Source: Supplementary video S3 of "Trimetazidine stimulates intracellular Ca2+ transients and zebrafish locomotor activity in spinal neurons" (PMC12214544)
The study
The authors treat zebrafish larvae with trimetazidine (TMZ), a metabolic modulator used against angina, and record swimming and neuronal calcium in several regions of the nervous system to ask how the drug acts on locomotion.

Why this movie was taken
It looks at the hindbrain, where neurons that contact and modulate motor neurons lie; the region analysed in the paper includes the Mauthner cells, but nothing is outlined here. A 4 dpf Tg(neurod1:GCaMP6f) larva, with the calcium sensor GCaMP6f in neurons generally, is immobilised in agarose and imaged from the dorsal side (40X for hindbrain). Left panel: Pre-TMZ; right panel: Post-TMZ, recorded after adding 100 µM TMZ and waiting 1 min. Colour is a look-up table of fluorescence: black and blue low, through red to yellow high. The printed clock, apparently min:s, runs 00:00 to 10:02 in both panels; playback is sped up. No scale bar.

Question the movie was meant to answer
Does calcium activity in the hindbrain differ between the recordings before and after TMZ, and if so, where and in what way?

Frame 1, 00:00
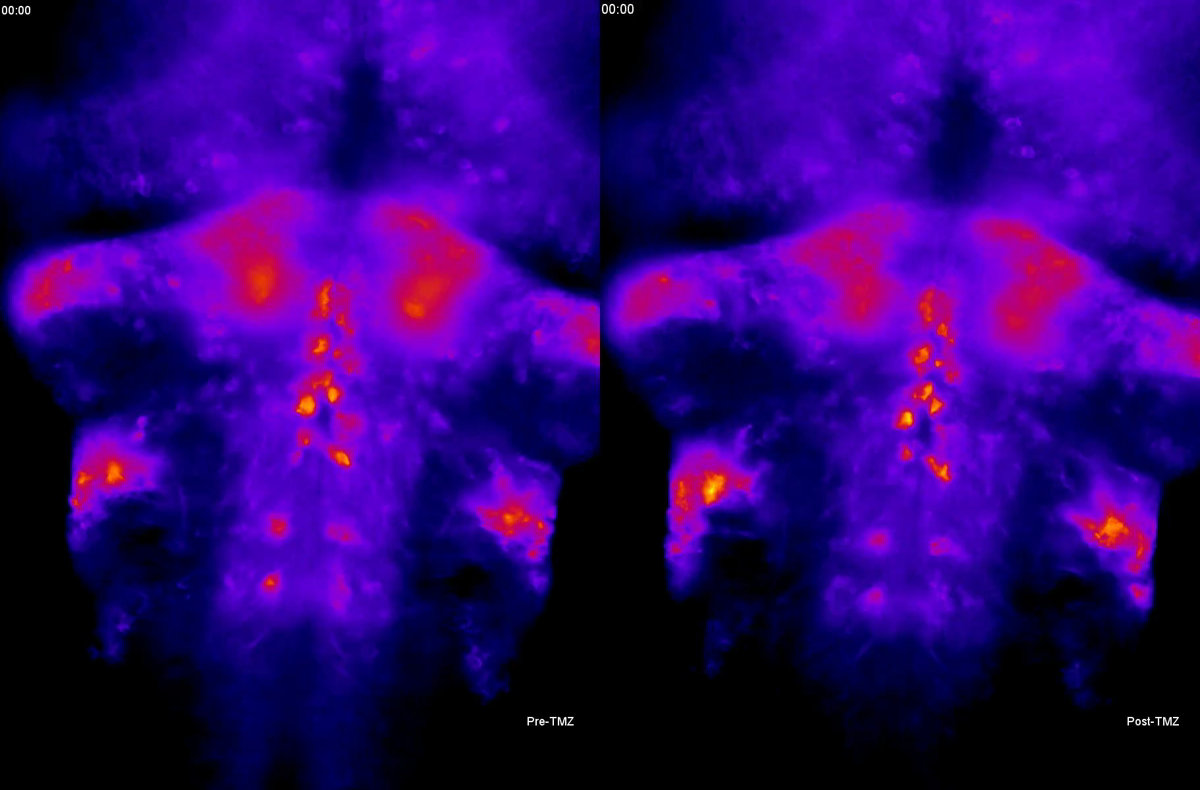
The larval hindbrain integrates sensory input and sends commands down the spinal cord. Its reticulospinal neurons, including the paired Mauthner cells that trigger escapes, drive or adjust the spinal circuits that make the tail swim. Firing opens voltage-gated calcium channels, so GCaMP6f brightens with activity, but resting brightness also depends on how much sensor each cell makes and on cell packing. Trimetazidine is known to inhibit fatty-acid β-oxidation and favour glucose use; the experiment asks whether hindbrain calcium activity differs soon after the drug is added.

With the head toward the top, the dimmer tectum probably lies in front of two broad, strongly fluorescent masses flanking the midline, most likely the cerebellum, whose granule cells express neurod1 strongly. Behind them, discrete neurons or small clusters line the hindbrain midline. The bright lateral clusters are probably cranial sensory ganglia beside the dark ears. The Mauthner cells cannot be identified with confidence.

The same layout appears in both recordings. After TMZ, the cerebellar hotspots and the small paired caudal hindbrain clusters look weaker, while the midline cells stay bright and the lateral clusters are at least as bright. One frame cannot separate resting signal from firing, or a drug effect from momentary activity or a focal shift.

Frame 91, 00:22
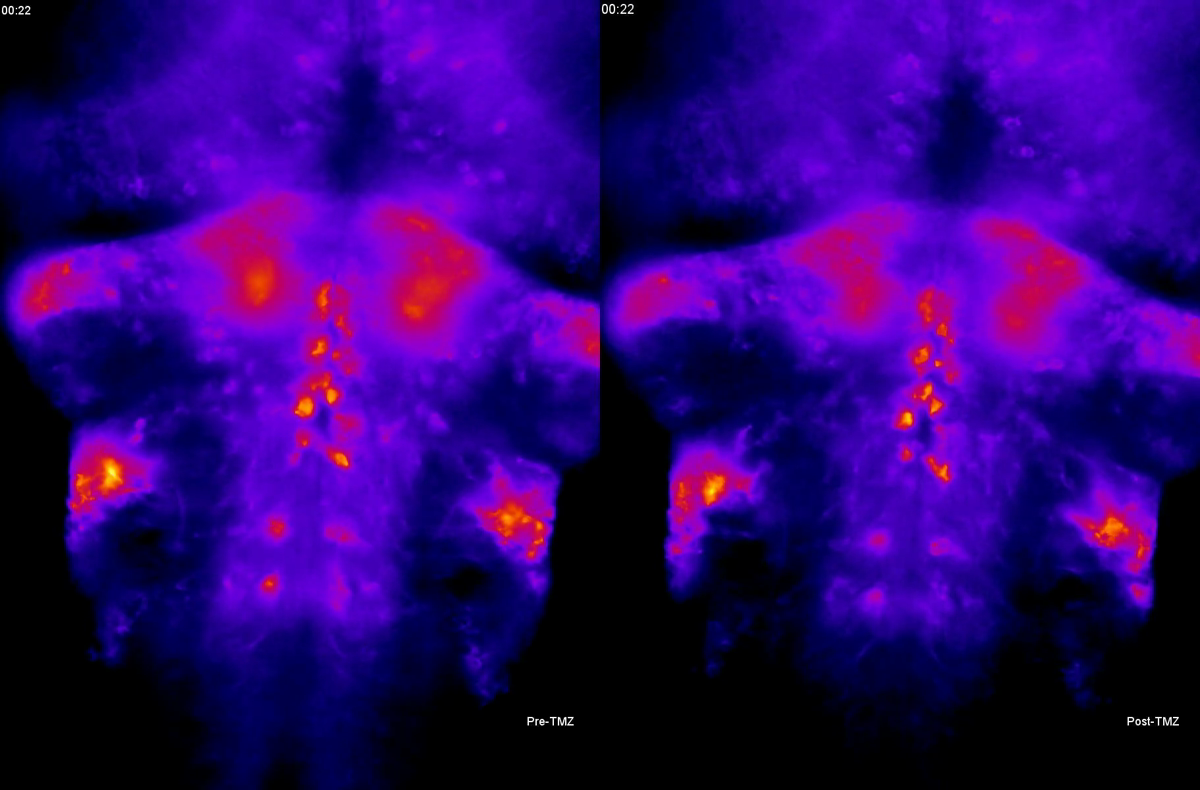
Before TMZ, both lateral ganglia go through a strong shared burst, probably as sensory neurons respond to an attempted movement or another stimulus. Their GCaMP6f signal jumps by about a fifth at 00:17, peaks nearly half above its earlier level at 00:20, and is already falling at 00:22. The two sides rise together by similar amounts, so a common trigger is likely. Tissue behind the ears, the outer cerebellum and the hindbrain brighten more weakly, while the whole head shifts and blurs slightly. That fits a real twitch with neural activity around it; movement alone would not leave both ganglia bright and decaying over seconds in place.

A few seconds earlier, at 00:12, a separate group of neurons and neurites in the outer front part of one tectum lights up for about a second without any shift. In other larvae, compact tectal assemblies fire together even without visual stimulation [PMC6021757].

After TMZ, the hindbrain has one bout of its own at 00:02: the diffuse caudal signal rises, most strongly on one side, both ganglia brighten by about a tenth, and the signal is nearly back to baseline a second later. The drug therefore has not silenced the circuit in these first seconds.

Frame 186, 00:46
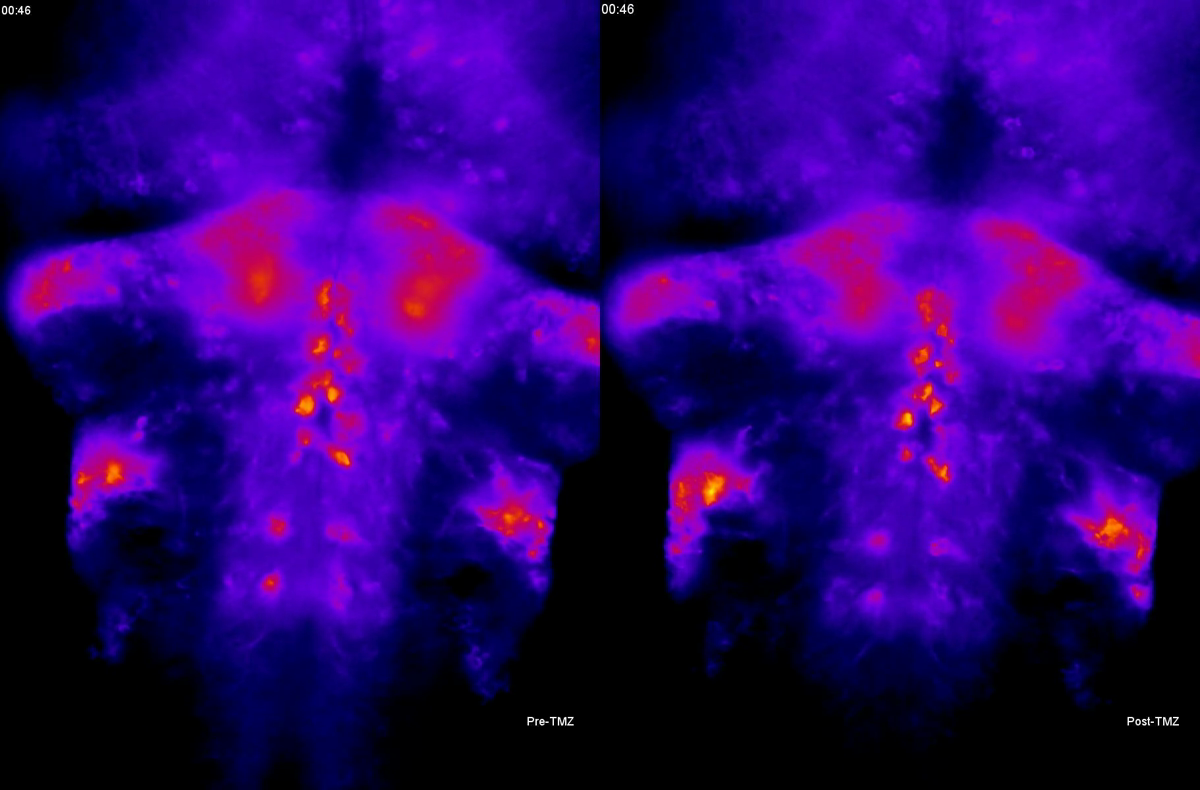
Before TMZ, both lateral ganglia return to rest together. Their signal has lost most of its rise by 00:26 and then eases down slowly to 00:46, as expected if a burst of sensory firing has stopped and calcium is being pumped out and buffered. GCaMP6f normally decays within about a second, so the burst probably involved repeated spikes. The head was left very slightly displaced by the twitch and creeps back over the following tens of seconds, far more slowly than the ganglia dim; a lasting focal change therefore does not explain the transient. No new bout follows in the hindbrain.

After TMZ, a weak bout passes through the ganglia and hindbrain at 00:33. Both ganglia brighten by about a tenth, and the caudal hindbrain on both sides rises with them for about a second. An even fainter rise comes at 00:30. Both-sided timing without a comparable shift favours neural activity over a tilt. The frontmost midline neurons also brighten slightly around 00:30 and stay raised, which fits a slow change in firing or resting calcium rather than a burst.

So in this interval the larva is quieter before the drug than after it, and the weaker cerebellar and caudal baseline after TMZ does not mean the circuit is inactive.

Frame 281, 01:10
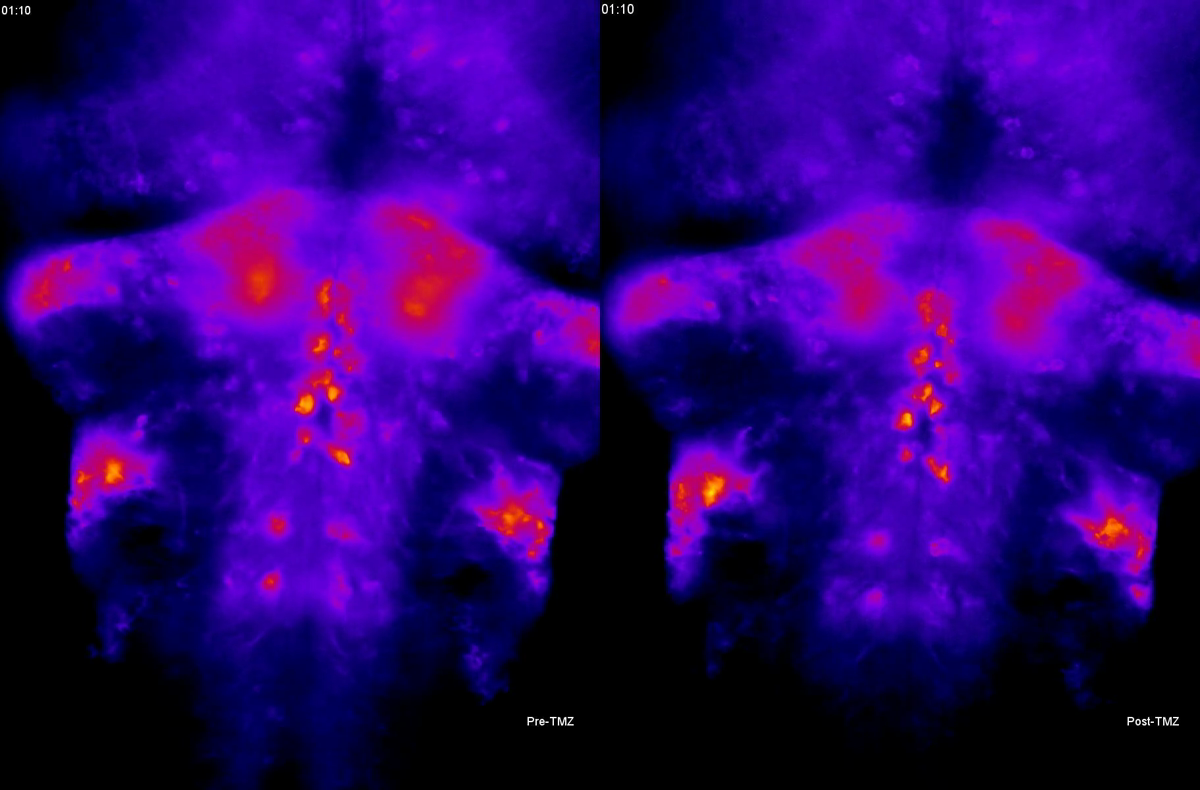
Before TMZ, the hindbrain fires in two brief bouts. At 00:47 both lateral ganglia brighten by about a sixth, together with a patch of tissue behind each ear and the caudal hindbrain. At 01:07 a much larger bout takes in almost the whole hindbrain: the diffuse caudal signal rises by about two-fifths on both sides of the midline, tissue toward the spinal cord lights up, and the ganglia, cerebellum and midline row brighten too. Each bout peaks within about a second and has largely decayed two to three seconds later.

The head jerks slightly at 01:07, so this is probably an attempted swim. Its brightness is greatest in the caudal hindbrain, next to the spinal cord, where descending neurons and neuropil would be active during a motor command; blurred light from deeper tissue could add to it. The ganglia may report self-generated movement, or share the stimulus that triggered it. Their order is not resolved.

Between bouts, midline neurons and cerebellum stay near their resting level, so most of their standing brightness reflects sensor content or tonic calcium rather than bursts. After TMZ, there is only a faint rise at 01:10, and the regional baselines drift slowly down.

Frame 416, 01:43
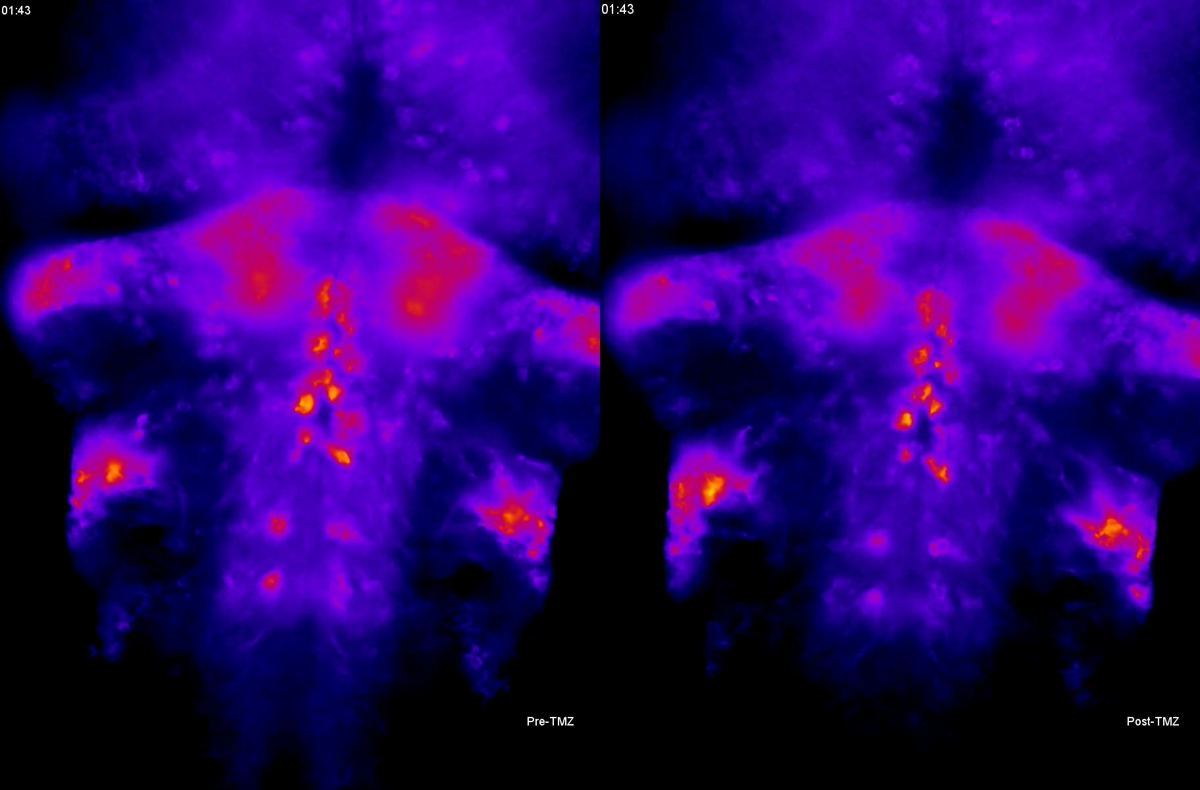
After TMZ, the ganglia and hindbrain have two weak bouts. At 01:12 and again at 01:21 both lateral ganglia brighten by a few percent up to about a twelfth, and the diffuse caudal hindbrain signal rises with them, then decays over a few seconds. The simultaneous rise on both sides, with little movement, fits a small shared volley of activity, perhaps a weak motor attempt and its sensory consequences.

Before TMZ, no hindbrain-wide bout occurs. Instead, small local groups act: at about 01:32 cells near the back of the midline row brighten for several seconds, and a patch in the outer front of one tectum lights briefly. Neighbouring cells do not move or brighten with them, so these are probably independent local discharges.

Beneath these events, the cerebellum fades gradually in both recordings, and the midline row and caudal clusters also fade, more clearly after TMZ. Changes spread over tens of seconds are far slower than GCaMP6f's decay after a burst. Bleaching, focal drift or falling resting calcium could all contribute, so a difference in baseline cannot simply be assigned to the drug.

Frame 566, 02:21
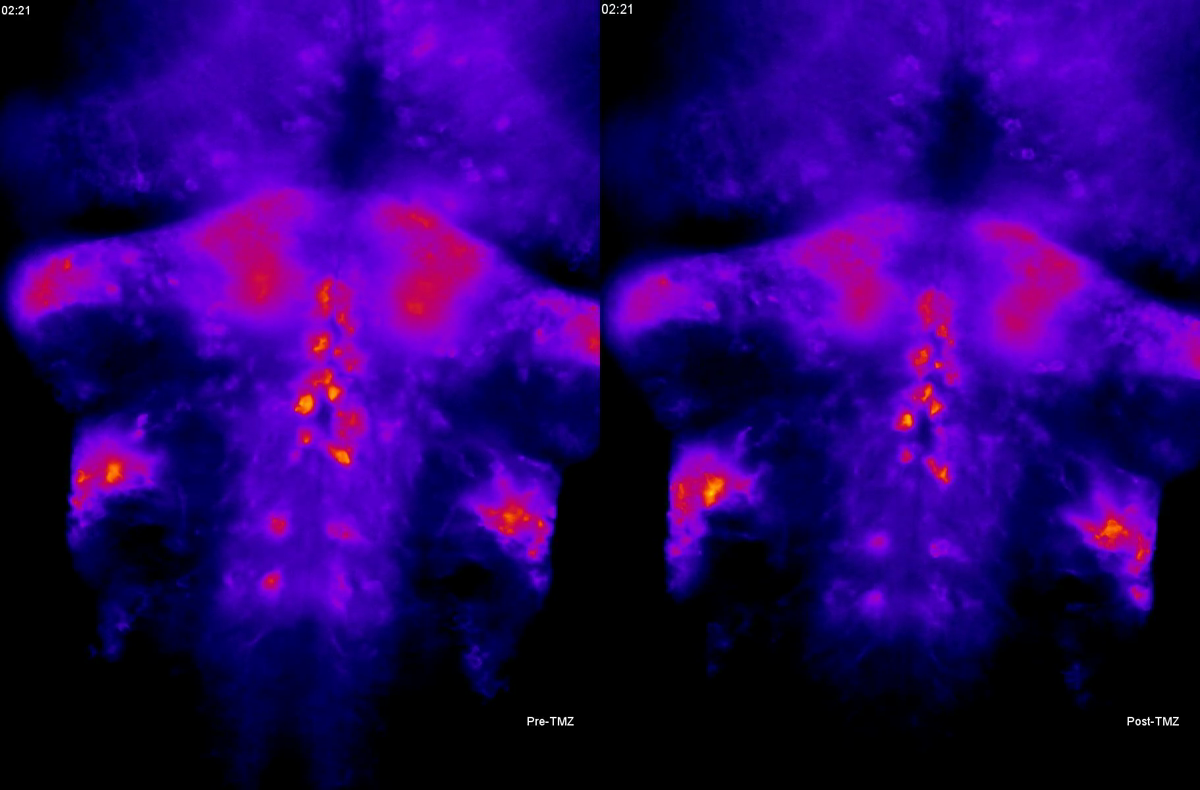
Both recordings contain short bouts of hindbrain and ganglion activity. Before TMZ, the diffuse signal rises through the hindbrain at 01:45 while the ganglia stay level; at 01:48 both ganglia brighten by about a fifth, with a smaller hindbrain rise. One ganglion flickers alone at 01:58. The two populations can therefore be active separately, so the hindbrain does not need a visible ganglion burst to fire, and a ganglion can fire without its partner.

After TMZ, both ganglia brighten together at 01:50 by about 15%, and the caudal hindbrain rises too; the signal then decays over roughly five seconds. This is a genuine paired bout, though smaller than its pre-drug counterpart.

Before TMZ, the outer front of the tectum also fires in small patches at 01:51 on one side and 02:17 on the other. From about 02:15, a few neurons near the back of the midline row begin to brighten steadily while their neighbours stay level. That slow, local rise, without a tissue shift, fits sustained firing in a small group. The cerebellum continues to fade slowly in both recordings.

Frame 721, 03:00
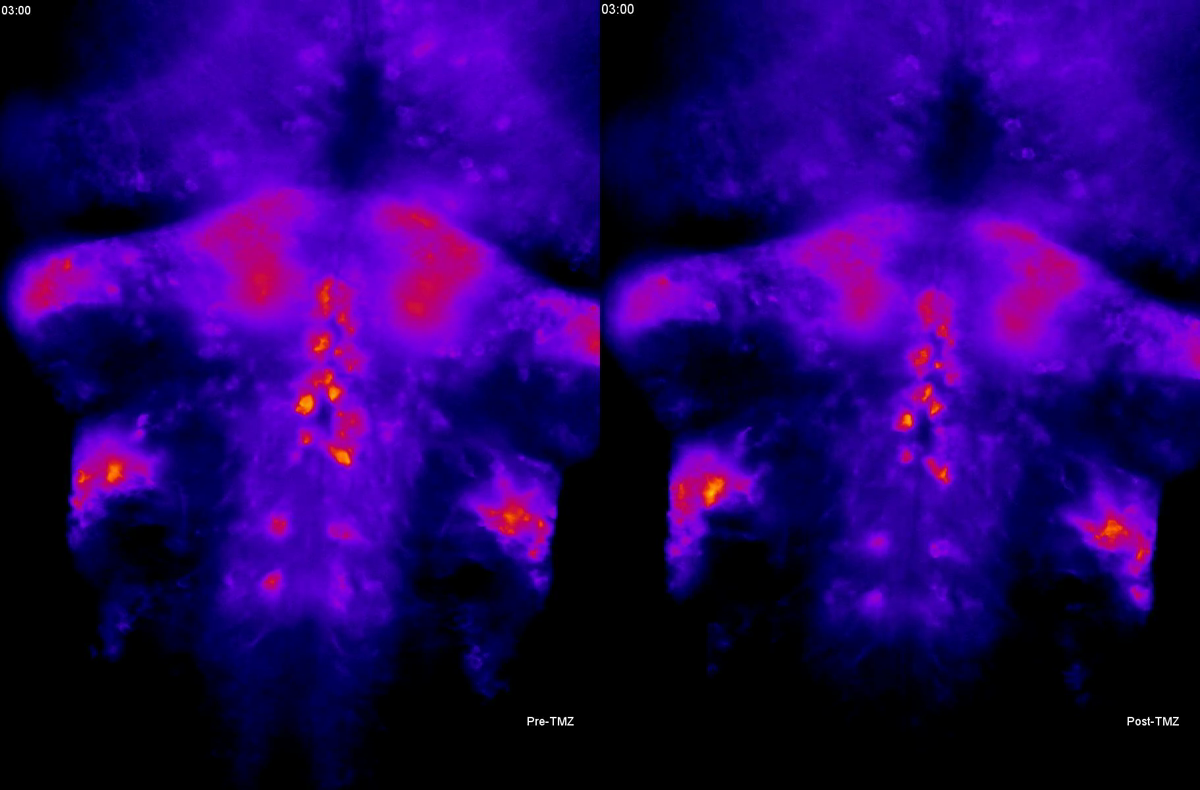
Before TMZ, the hindbrain goes through a strong, widespread bout at 02:26. The diffuse caudal signal rises by about half on both sides and reaches toward the spinal cord, the outer cerebellum and midline row brighten, and both lateral ganglia stay bright through 02:27 before settling over the next few seconds. The head moves very slightly. As at 01:07, an attempted swim is the likeliest explanation: a motor command recruits caudal hindbrain circuits, while sensory neurons respond to the resulting movement or to whatever set it off.

A slower activity runs in parallel. The small group near the back of the midline row, already brightening by 02:21, keeps rising after the bout, peaks around 02:43 at about a third above its earlier level, and then starts to fall. A change lasting tens of seconds in a few cells, while those around them hold position, fits sustained firing followed by easing. These neurons are therefore not merely a constant bright landmark.

After TMZ, no clear bout appears between 02:21 and 03:00; all regions drift gently downward.

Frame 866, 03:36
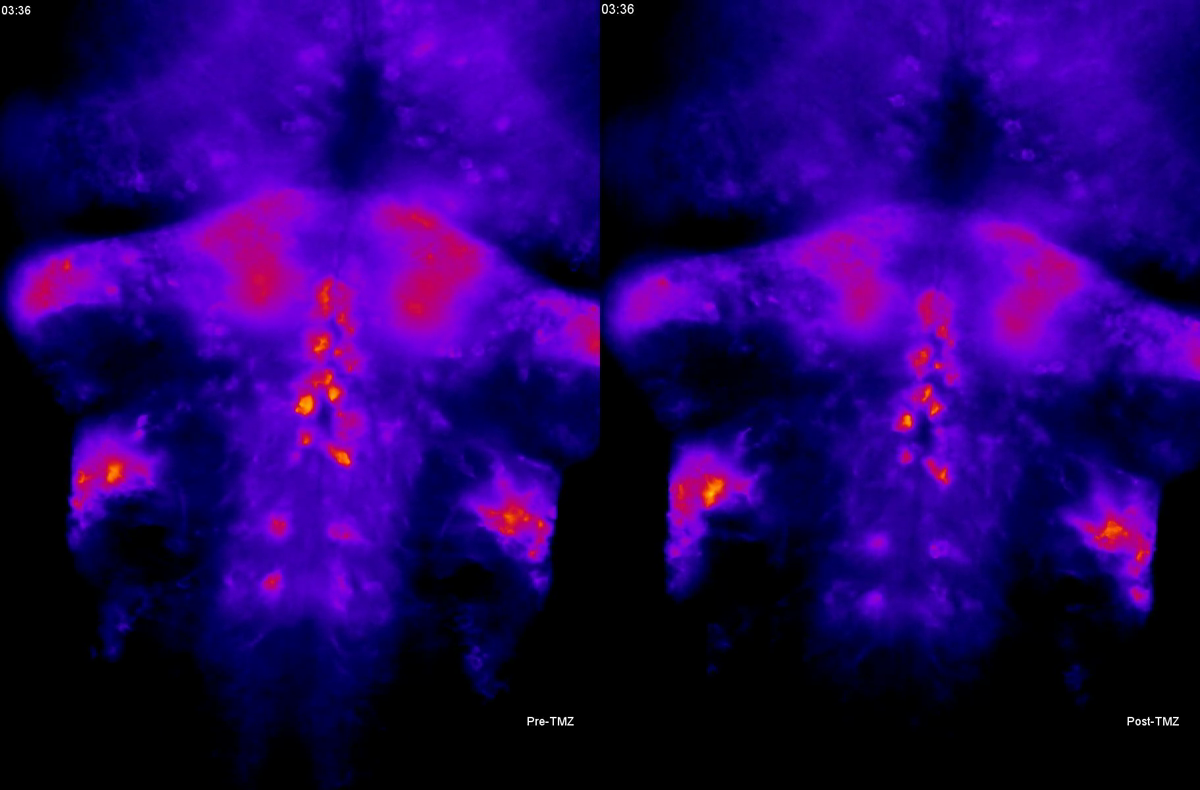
After TMZ, the larva makes a vigorous movement at 03:01: the entire head is smeared in a single moment, and is back in place a second later. Both lateral ganglia are then bright by about a tenth, and the caudal hindbrain signal is raised; both decay over several seconds. The smear prevents any reading of brightness at the instant of movement, but the decay afterwards, with the tissue sharp again, fits calcium left by a swim attempt. The drug has therefore not stopped the larva from trying to move.

Before TMZ, both ganglia brighten by about a fifth at 03:05, with only a slight rise in the hindbrain and no clear movement. That looks more like a sensory volley than a full motor bout. A patch in the outer front of one tectum also fires at 03:01. The midline group that was active before 03:00 continues to settle and is near its resting level by about 03:10.

The cerebellum and caudal clusters remain weaker after TMZ and drift down in both recordings, but that baseline says little about whether bouts occur.

